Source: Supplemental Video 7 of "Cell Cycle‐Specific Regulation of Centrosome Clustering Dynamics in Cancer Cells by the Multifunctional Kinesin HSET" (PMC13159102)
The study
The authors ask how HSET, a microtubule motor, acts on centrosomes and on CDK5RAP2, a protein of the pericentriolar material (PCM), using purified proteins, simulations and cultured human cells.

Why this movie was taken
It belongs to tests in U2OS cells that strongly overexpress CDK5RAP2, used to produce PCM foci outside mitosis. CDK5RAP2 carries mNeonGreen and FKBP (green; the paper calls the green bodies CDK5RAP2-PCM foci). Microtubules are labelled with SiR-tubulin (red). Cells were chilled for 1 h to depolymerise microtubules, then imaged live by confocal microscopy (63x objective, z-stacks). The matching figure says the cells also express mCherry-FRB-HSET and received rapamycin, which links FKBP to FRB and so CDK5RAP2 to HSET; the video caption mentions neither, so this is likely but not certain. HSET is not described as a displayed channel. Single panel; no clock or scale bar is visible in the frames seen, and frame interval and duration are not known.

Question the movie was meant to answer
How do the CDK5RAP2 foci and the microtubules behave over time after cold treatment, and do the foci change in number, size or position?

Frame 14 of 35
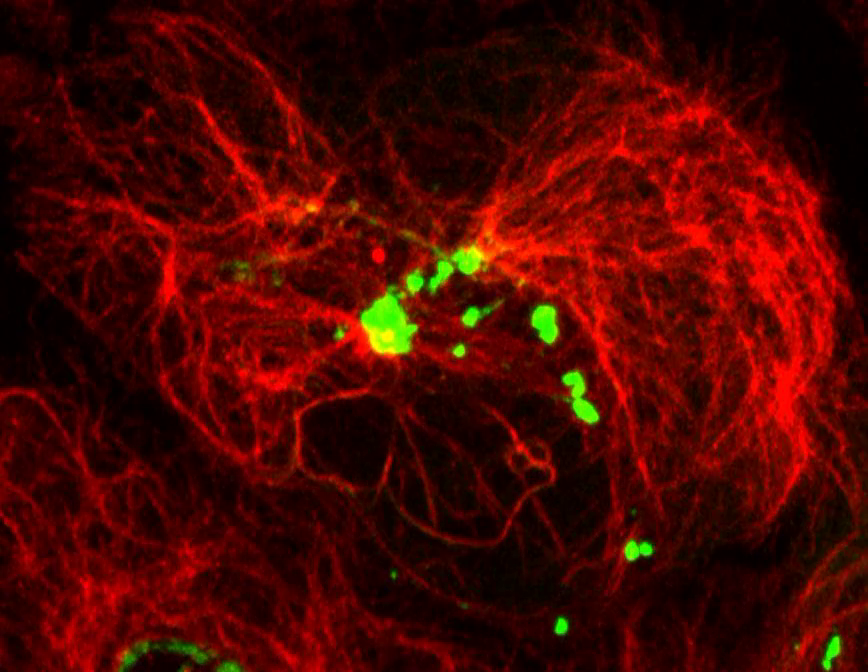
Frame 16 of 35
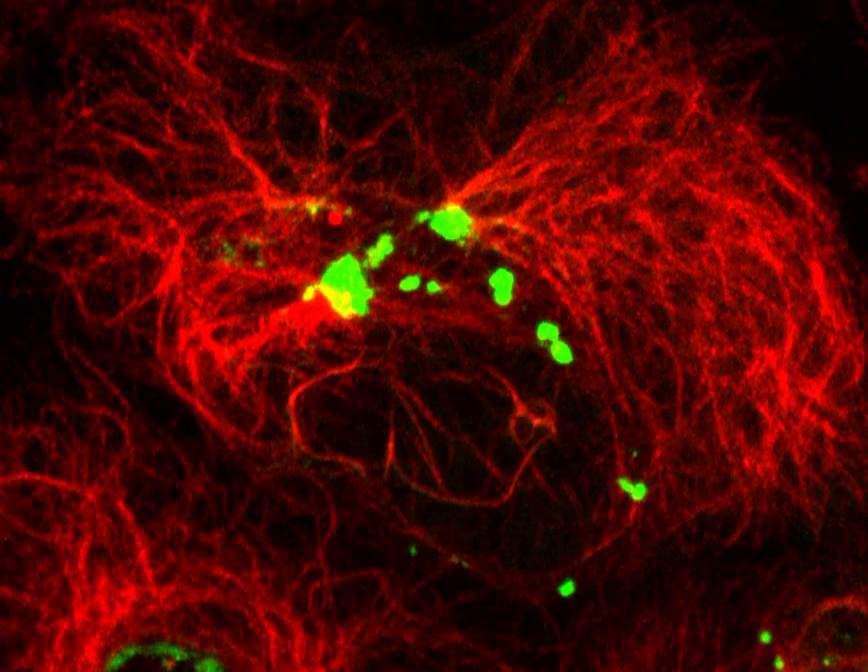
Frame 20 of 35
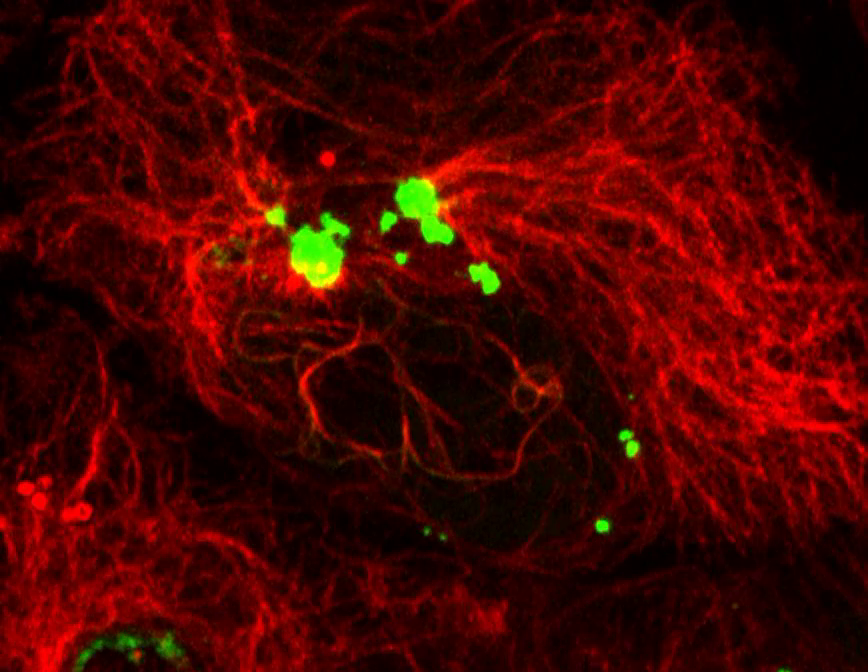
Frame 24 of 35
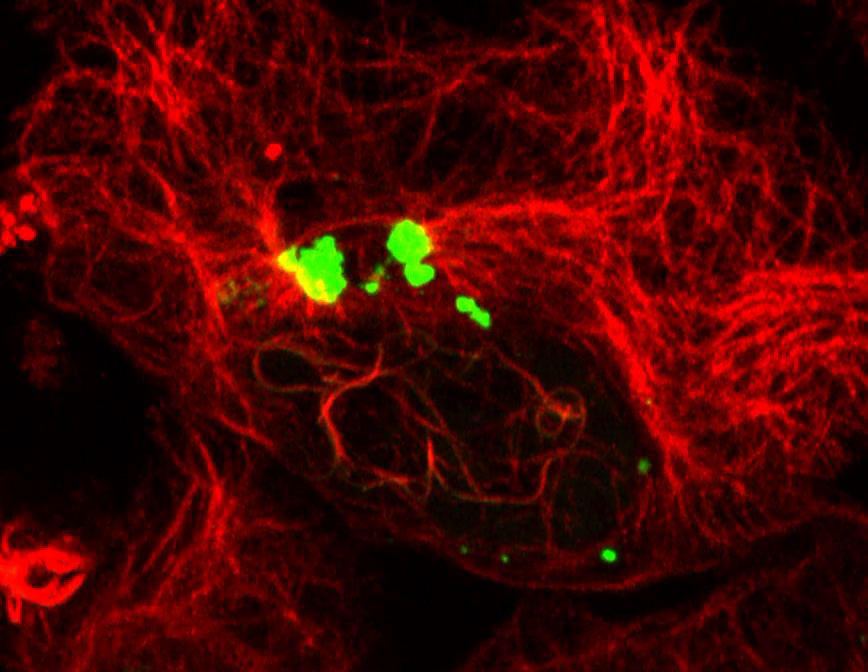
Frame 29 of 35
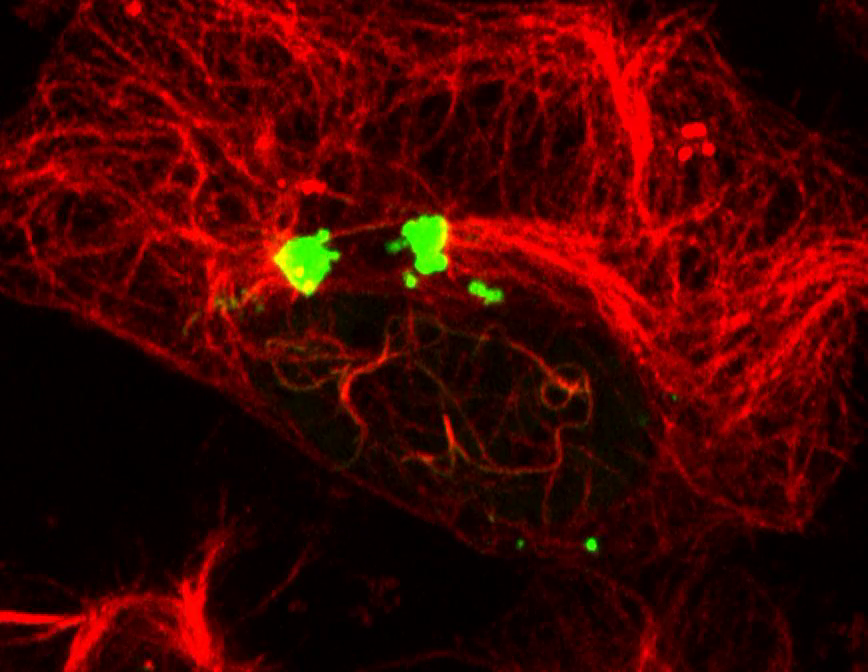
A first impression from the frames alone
Dispersed CDK5RAP2 reverses compartments, from cytoplasm to the probable nucleus. The oval starts darker than the cytoplasm and ends brighter, while the cytoplasmic pool falls. Fading of the label cannot make one compartment rise. HSET has a nuclear localization signal, so tethered CDK5RAP2 might be carried in by the motor. That mechanism is a guess, and the paper's comparison nuclei do not brighten. Cold stress or a leaky envelope could also explain it.

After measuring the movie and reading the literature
Tethered centrosome protein may move into nucleus
In the one cell filmed for nearly three hours after cold treatment, the diffuse pool of a centrosome protein faded from the cytoplasm while the probable nucleus became steadily brighter, possibly because a tethered motor protein carried it in.

The cause is untested and the only other live rapamycin movie does not repeat the reversal. What is seen is firm but small in number: 1 of 1 cell.

CDK5RAP2, when overexpressed, forms cytoplasmic foci plus a diffuse pool. In this cell the oval among the foci starts nearly black in green beside bright cytoplasm, and ends brighter than the cytoplasm, with a sharp edge and nucleolus-like holes. Nucleoplasm rises from about 0.8 to 5.3, cytoplasm falls from 16.7 to 1.25, and their ratio passes one at frame 20, about 95 min by matching to Figure 5O. Background is flat and red in the oval falls, so display gain and tubulin bleed-through fail. Early tracking is poor and blacks are clipped, so the fold change is approximate, although the early darkness is plain by eye.

Among other movies, 2 of 2 cells without rapamycin stay nucleus-excluded (0.09-0.10 and 0.11-0.15). With HSET and rapamycin but no cold, 0 of 1 reverses in about 80 min: the nuclear region holds near 6 while cytoplasm halves, ratio 0.20 to 0.38. That leaves a need for cold possible. The present cell was also below one at 80 min, and 2 of 2 transfected, uncooled cells fixed after 2 h rapamycin in Figure 5D show faint nuclear CDK5RAP2-channel signal, as does the cooled cell of Figure 5M. No cooled control without rapamycin covers this time scale.

The best explanation, about 60%, is piggyback import: the nuclear signal of FRB-HSET carries FKBP-CDK5RAP2 inward. HSET is not displayed, and an NLS-dead HSET, rapamycin without HSET, and a leakage control are missing. A cleaved tagged fragment would look alike. Bleaching and uptake by foci may explain much of the cytoplasmic loss.

Filaments in the nuclear footprint gain green about threefold above nucleoplasm from frame 9 to 35 while cytoplasmic microtubules lose it; at matched red the final difference is about tenfold. This fits a nuclear pool, but their depth is unknown and they existed in red from the start.

The passages I found in the paper describe foci clustering and HSET moving outward, not CDK5RAP2 moving inward; its panels show the end state without comment. Supplementary images, including S9 and S10, could not be displayed. The nearest opened paper proposes that KIFC1 carries factors into nuclei (PMC6534603). What remains new is one live case of a known kind, useful as a caution that this tether may also change where CDK5RAP2 resides.

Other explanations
(1) Cleaved mNeonGreen-FKBP fragment, alone or imported by HSET: about 13%; not separable from full-length protein here. Entry alone is disfavoured by 2 of 2 excluded movies without rapamycin. (2) Cold-damaged or leaky envelope, or cold-dependent import: about 10%. S10, uncooled, lacks the reversal, which counts for this rival; against it, 2 of 2 transfected uncooled cells in Fig. 5D show nuclear signal, and simple leakage would level at 1, not reach 4.2. No cooled cell without rapamycin was filmed at this time scale. (3) mCherry-HSET bleed-through: about 7%. S9 and Fig. 5B show none, but Fig. 5D's faint green copies the HSET pattern. (4) Focus drift or signal above or below the nucleus: about 5%; drift is real in the movie, but it cannot make an excluded pool brighter than all cytoplasm with nucleolus-like holes. (5) Rapamycin or stress response without HSET: about 4%; untested. (6) SiR bleed-through or display gain: about 1%; red falls, background flat.

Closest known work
Nearest opened: PMC6534603 (passages), KIFC1/HSET has an NLS and is proposed to carry replication factors into the nucleus; no CDK5RAP2, no dimeriser, no live cargo transfer. What is left as new is one live cell with a compartment reversal of tagged CDK5RAP2, mechanism untested. Also opened: PMC6451007, nuclear tubulin and cold, in plant cells for the cold effect. PMC3641059: opened with three keywords, no match, so only its abstract informs: FKBP/FRB translocation assay. Not opened, abstract only: PMC7463951 (piggyback import is prevalent), PMC12068675 (nuclear FKBP/FRB split enzyme), PMC6765185 (importin-alpha1 and KIFC1). Dimeriser shuttling through a partner's NLS is established knowledge, not a tool result.

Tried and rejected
Automatic nucleus masks in S10 failed in several frames and were replaced by a fixed region, which cell movement and overlying cytoplasm affect. S10 restarts near frame 100, so later frames are not new times. S9 masks include some perinuclear dark area in a few frames. The neighbouring nucleus here leaves the field and its region slides onto its rim (33.9-53.3 in frames 13 and 17), so it is no control. Mass balance not attempted: saturated foci, clipped blacks, cell partly out of frame. Red bleed-through, display gain and repeated frames rejected.

